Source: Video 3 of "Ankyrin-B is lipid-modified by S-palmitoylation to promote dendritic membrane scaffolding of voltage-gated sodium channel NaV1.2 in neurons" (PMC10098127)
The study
The authors ask whether ankyrin-B, a scaffolding protein, carries the lipid modification S-palmitoylation, and whether this matters for where it sits and what it does in neurons, including axonal cargo transport.

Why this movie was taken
It is the wild-type add-back condition of the transport experiment. Cultured hippocampal neurons from floxed Ank2 mice were transfected with Cre-2A-BFP to delete ankyrin-B, wild-type 220-kDa ankyrin-B-GFP to replace it, and Syt1-tdTomato, which marks a synaptic vesicle protein. Axons were filmed live at DIV4, 48 h after transfection, at 37°C. Left: Syt1-tdTomato (red). Right: the same field in greyscale with KymoToolBox tracking marks (red retrograde, green anterograde, blue stationary). BFP and GFP are not shown. 150 frames, 5 frames/s, printed clock 0.0 to 29.8 s. No scale given.

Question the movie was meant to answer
How do Syt1 particles behave along these axons when wild-type ankyrin-B is supplied after Cre deletion?

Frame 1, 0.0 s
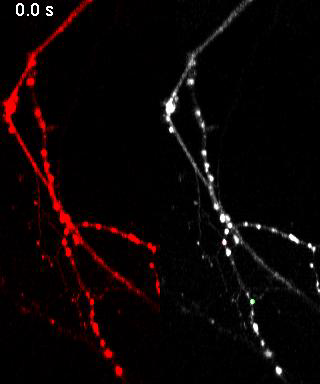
These are axons of cultured hippocampal neurons carrying synaptotagmin-1, a synaptic vesicle protein made in the soma and shipped outward on vesicle precursors. From other work, kinesin-3 motors, mainly KIF1A, drive these precursors outward [PMC10365837], toward microtubule plus ends, while dynein with dynactin brings cargo back. Ankyrin-B couples dynactin to organelles containing the lipid PI3P and so promotes axonal transport [PMC5089861]. If the file match is right, Cre has removed the neuron's own ankyrin-B and the wild-type 220-kDa form replaces it. GFP is not shown here, but the paper's Movie 5 films ankyrin-B-GFP in this same field, which supports the replacement step; the Cre deletion cannot be checked.

At the start, the thin neurites hold Syt1 in discrete puncta strung like beads, densest where branches diverge. These are probably vesicle clusters in varicosities or forming presynaptic sites, though some may be cargo paused between runs. A thicker, smoother process carries more diffuse signal, and the brightest clusters are saturated, hiding any small carriers within. The tracking marks one punctum on a descending branch as anterograde and, faintly, one near the branch point as retrograde, but a single frame cannot show movement.

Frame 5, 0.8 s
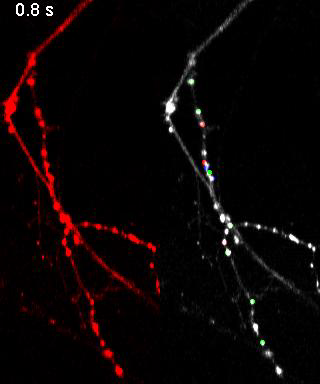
Most Syt1 cargo stays docked or paused over this 0.8 s, and the little movement visible is short and local. On the beaded neurite upstream of the branch point, the tracking now marks anterograde, retrograde and stationary particles within a few beads of each other. The anterograde one in that group creeps about a bead's width or less toward the branch point. The quickest cargo carries no mark: a faint Syt1 punctum draws out of the bead beside the small side twig and stands clear of it, more than a bead's width toward the branch point, by 0.8 s, probably under kinesin. The bead it leaves is marked retrograde, but that slight opposite shift may only be its centre moving as the punctum departs.

Several other marked beads, including those on the descending branch, barely move, so a directional mark here does not by itself mean a sustained run. The side branch keeps its chain of beads in place, which fits clusters that are anchored or long paused. This says nothing yet about what ankyrin-B contributes.

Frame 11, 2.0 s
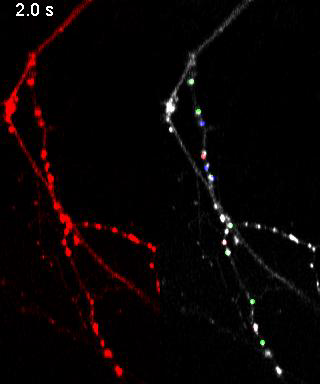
Two Syt1 carriers now make short, opposed moves between neighbouring clusters, while almost all other cargo stays put. On the beaded neurite upstream of the branch point, the anterograde-marked carrier edges toward the branch point and reaches the next bead, marked stationary, by about 1.6-1.8 s. Its mark is gone at 2.0 s, so it has probably paused or become lost in that bright cluster. Meanwhile the retrograde-marked carrier climbs roughly a bead's width the other way, faster near the end, to the lower edge of the bead upstream. These steady one-way shifts make bead-centre drift less likely for this pair. They would fit vesicles handed between varicosities, with kinesin driving one and dynein the other, though the motors are not visible.

The bead beside the side twig is marked stationary from 1.0 s. The faint punctum that left it blurs into a streak reaching toward the next bead by about 1.6-1.8 s, so it has probably moved on anterograde. The side-branch chain and the marked beads on the descending branch hold their positions, consistent with anchored or long-paused clusters.

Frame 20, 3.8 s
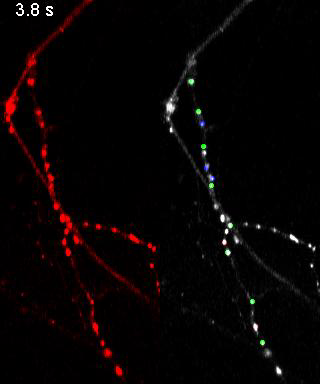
Both mobile Syt1 carriers now get past the clusters where cargo seemed to collect, so these beads act as way-stations rather than end points. The retrograde-marked carrier merges with the upstream bead by about 2.4 s, emerges on its far side by 3.2 s, and is then marked anterograde from 3.6 s. That suggests a reversal, with dynein yielding to kinesin on the same vesicle, but it has moved back only slightly so far, and the new mark could belong to another particle.

Further down, an anterograde-marked carrier leaves a stationary-marked bead from about 2.8 s and advances steadily toward the branch point by about a bead's width. The untouched Syt1 signal stretches the same way. It could be the carrier lost earlier, restarting after a pause, or different cargo released from the cluster.

Elsewhere, the side-branch chain and the descending branch hold their cargo still, even where particles carry directional marks.

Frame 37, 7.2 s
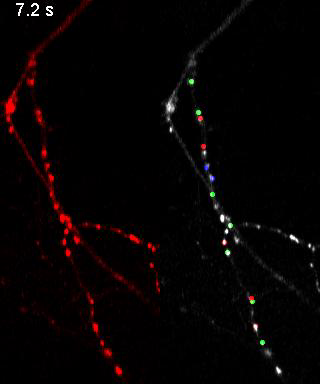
The descending branch now releases Syt1 cargo, which makes the longest run so far. A retrograde-marked carrier leaves a bright cluster by 4.4 s, climbs steadily to a resident bead upstream, overlaps it at about 6.6 s and is past it by 7.2 s, a run of about five bead widths. That bead's Syt1 signal now extends upstream too. Such an even run suggests sustained dynein-driven transport, and the resident cargo evidently does not block the track.

Upstream of the branch point, movement is more intermittent. The bead beside the side twig stays still until about 5.0 s, then moves retrograde until its Syt1 nearly joins the next cluster. The carrier marked as reversing goes slightly anterograde until 5.0 s, then slowly returns, which fits alternating or opposed motors, although each excursion is small. The anterograde carrier below creeps until 6.6 s, then advances faster, as if a brake or tether had released.

The side branch, which carries no tracking marks, also lets cargo go: its third bead out from the branch point starts to slide outward at about 5 s and has shifted about a bead's width by 7.2 s. That bead is therefore a paused carrier rather than an anchored cluster. Both directions work here, but without the comparison conditions this cannot be credited to ankyrin-B.

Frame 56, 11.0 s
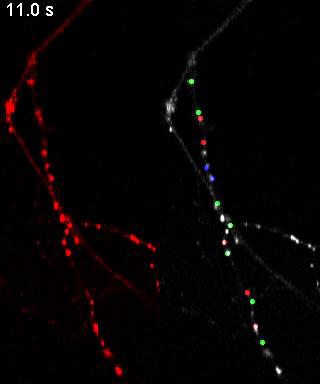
Syt1 cargo now moves in both directions on all three neurites, and the side branch makes the clearest delivery. The bead that had begun to slide outward accelerates, covers about two bead widths from 7.2 to 9.2 s and joins the large cluster beyond, leaving its old site empty. Movement away from the branch point is probably anterograde and kinesin-driven. Upstream of the branch point, the anterograde carrier advances until about 9.2 s, then slows and meets the next bead by 11.0 s, probably pausing or docking there.

The carrier from beside the side twig slips anterograde by about a bead's width between 7.6 and 9.4 s, just short of the cluster it was approaching, then climbs again from about 9.6 s. Such a swing fits alternating motor activity or a brief tether. The carrier that reversed earlier, further downstream, now creeps steadily retrograde away from a bead that stays put.

On the descending branch, the retrograde run stops just past the resident bead and its mark disappears by about 8 s. Its Syt1 signal then slips back anterograde by more than two bead widths, turns at about 9.2 s, and passes the bead again with its mark restored. The trace is continuous, so one carrier reversing twice is more likely than a second carrier, as expected if kinesin and dynein both ride on it.

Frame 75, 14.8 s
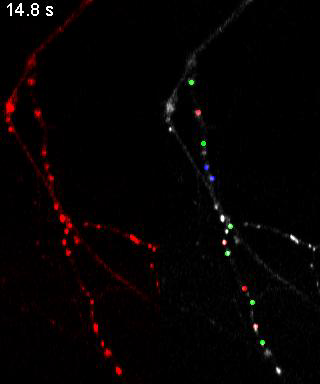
Syt1 cargo is now joining resident clusters on the upstream neurite, while the descending branch keeps sending a carrier retrograde. The retrograde carrier beside the side twig closes its last gap steadily and overlaps the upstream bead by about 13.6-14.2 s. The Syt1 signal there changes from elongated to compact, so the cargo has probably merged or docked, although two vesicles too close to resolve would look the same. Near the branch point, the anterograde carrier's mark ends between 12.8 and 13.6 s at a bead that remains, which fits a pause or capture.

Between these sites, another carrier switches from retrograde to anterograde by 12.2 s. Its later movement is tiny, so motor switching is only one possibility.

On the descending branch, the retrograde carrier moves fastest in the first second, then creeps. Its Syt1 now separates from signal left behind, and it slows without a bright cluster ahead. On the side branch, a faint unmarked Syt1 punctum leaves a distal bead at about 13.2 s and slides toward the branch point, nearly reaching the large cluster by 14.8 s. That cluster, which took in outbound cargo earlier, is therefore approached from both sides.

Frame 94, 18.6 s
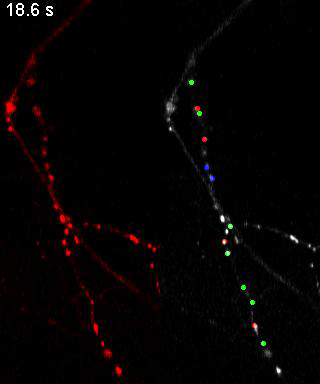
Cargo that had gathered at clusters on the upstream neurite now starts to leave again, so those stops look temporary. The bead where the retrograde carrier had seemed to dock carries two marks from about 15 s, one retrograde and one anterograde. They stay almost together until 18.0 s, when the retrograde one steps upstream and the Syt1 signal stretches the same way. Two vesicles were therefore probably lying too close to resolve, though the one leaving need not be the one that arrived.

The anterograde carrier that stopped near the branch point also restarts, though unmarked. Syt1 stretches downstream from its bead at about 15-16 s, a separate punctum stands clear by 16.4 s, waits over a second against the branch-point cluster and has joined it by 18.4 s. Its earlier stop was a pause of a few seconds, probably with kinesin re-engaging.

Between these two, another carrier switches from anterograde to retrograde by 16.0 s, barely moves until about 17.4 s, then speeds up. A separate Syt1 punctum now stands clear of the bead behind it. A stalled start followed by escape fits dynein overcoming a tether or an opposing kinesin.

On the descending branch, the retrograde carrier picks up speed after 16 s, climbs about a bead's width, then turns at about 17 s and backtracks by less than that. Most other clusters stay in place.

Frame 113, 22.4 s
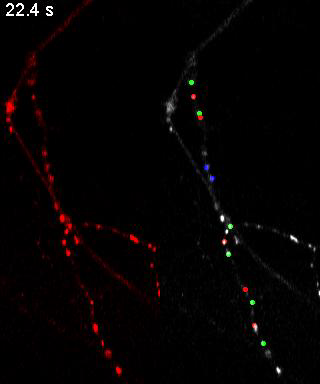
Two Syt1 carriers on the upstream neurite now run retrograde one behind the other, each with its own timing, so release is probably set carrier by carrier. The leading one leaves its bead quickly, then almost stops from about 19.8 s, and its Syt1 punctum now stands alone between two clusters. Pausing there needs no visible cluster; it could reflect balanced motors, detachment or an obstacle on the track.

The follower slows until about 20.4 s, with a passing anterograde mark at 19.8 s but no clear step back, then runs several bead widths and reaches the bead the leader left. Its old site has lost its punctum while neighbouring beads hold still, so this is cargo movement, probably by dynein.

At the branch point, unmarked Syt1 signal emerges from the far side of the cluster from about 19.2 s and fills the gap at the start of the descending branch by about 20.4 s. This is probably the anterograde carrier after crossing the cluster, though different cargo could have been released. On the side branch, a faint punctum creeps from the large cluster toward the branch point.

On the descending branch, the reversed carrier keeps going anterograde by more than a bead's width, turns near 20.4 s and climbs back. That strengthens the case for bidirectional motor switching, with little net transport.

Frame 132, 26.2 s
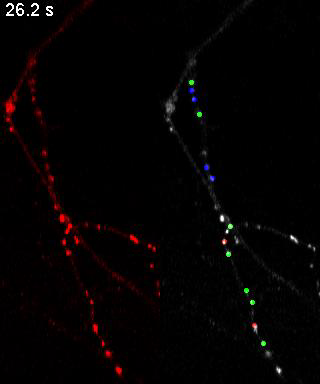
The following Syt1 carrier on the upstream neurite now overtakes the stalled leader, so a paused carrier evidently does not close the axon to cargo coming from behind. The follower passes the resident bead slowly by 23.6 s, speeds up and overlaps the leader at about 25.0 s. A weaker punctum like the follower's emerges upstream at a similar pace, while the brighter one stays where the leader stood, so an exchange of identity is unlikely, though not excluded. The overtaker then slows and is marked stationary by 26.2 s. Overtaking could mean parallel microtubule tracks or a detached leader beside the track. The leader's only movement was a slip anterograde of less than a bead's width before the follower arrived.

On the descending branch, the carrier climbs retrograde until about 23.0 s, reverses by 23.6 s and returns almost to where it began. This repeated turning without net progress fits opposed or alternating motors. On the side branch, the faint punctum comes to rest about halfway between the large cluster and the branch point, so cargo pauses there too without a visible cluster. Most other clusters stay in place.

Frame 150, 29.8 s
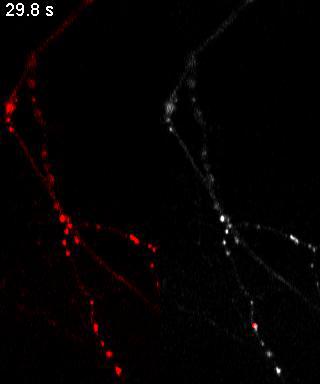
The leading Syt1 carrier on the upstream neurite ends its pause and finishes its retrograde run at the next cluster. It steps away at 26.8 s, and its mark is lost beside that resident bead by 27.4 s. At 29.8 s its former site has no Syt1 punctum, so the cargo has probably docked or become too close to resolve. The carrier just behind stays stationary, so the two still restart independently.

On the descending branch, the oscillating carrier creeps anterograde until about 27.4 s, turns by 28.0 s and climbs beyond its 26.2 s position by 29.2 s. Dimmer Syt1 signal now extends upstream there. Another turn favours repeated dynein-kinesin switching on one vesicle, although a second carrier remains possible.

Most other clusters persist even as their tracking marks end, so losing a mark is not evidence of docking or departure. Overall, a few carriers move intermittently in both directions among anchored clusters; whether wild-type ankyrin-B restores this needs the comparison movies.

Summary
Axons move Syt1 vesicle precursors with opposing motors, from other work kinesin-3 outward [PMC10365837] and dynein-dynactin inward; the motors are not visible here. Over 30 s, most Syt1 stays in clusters near the branch point and along the branches, while a few carriers move intermittently between them. Upstream of the branch point, one carrier runs anterograde from 2.8 s, pauses at the next bead from about 11 s, restarts at about 15 s and joins the branch-point cluster by 18.4 s. Another creeps retrograde and seems to dock at about 14 s, but cargo leaves there again at about 18 s. Two carriers then run retrograde in sequence; the follower overtakes the stalled leader at about 25.0 s and reaches the next cluster by 27.4 s. On the side branch, one bead slides outward from about 5 s and joins a large cluster by 9.2 s, and fainter cargo later comes back. On the descending branch, one carrier passes a resident bead by 7.2 s, slips back, passes it again, and keeps reversing until 29.2 s with little further net progress. Overall, clusters act as leaky way-stations, and release is carrier by carrier.

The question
The movie answers it partly. With wild-type ankyrin-B supplied, Syt1 particles are mostly stationary, and a minority travel both ways in short, interrupted runs. The anterograde run shows between 3.8 and 11.0 s; retrograde displacement shows between 11.0 and 22.4 s, when a punctum appears between upstream clusters. About 10 of 18 marked tracks shift by less than a bead's width, including several marked anterograde, while some moving cargo is unmarked, so the marks are an imperfect measure of motility. Directions rely on the authors' assignment, since no soma is visible. The paper's Movie 5 shows ankyrin-B-GFP in this same field, which supports the condition; Cre deletion is not shown. In the single fields supplied, about 8 of 18 marked tracks here move clearly, against 2 of 15 with Cre alone, 14 of 19 without Cre and 15 of 22 with the AAAAA form. That would fit rescue, but with one field each and no scale it cannot show it. Signal also bleaches by more than half, so dimming alone is not departure.

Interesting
1. Repeated reversals on the descending branch (7.6-29.2 s) could mean kinesin and dynein alternate on one vesicle. Confidence is moderate to high, because the Syt1 trace is continuous through the early turns, though a tether could contribute. Sparse photoactivated Syt1 with labelled dynactin, plus acute motor inhibition, would test it.

2. One upstream carrier overtakes another at about 25.0 s, which could mean parallel microtubule tracks or a detached vesicle beside the track. Confidence is moderate that it is a true overtaking, since a dim punctum goes in and a dim one comes out, and low for the cause. Two-colour pulse-chase labelling of Syt1 with microtubule imaging would test it.

3. In Movie 5, ankyrin-B-GFP follows most of the moving Syt1 carriers, including the overtaking pair and the reversing one, so ankyrin-B probably rides on this cargo in both directions. Confidence is moderate: a GFP-positive carrier on the side branch (15-19 s) lacks a matching Syt1 trace, which argues against simple bleed-through. Single-colour controls and a form of ankyrin-B that cannot bind PI3P would test this.

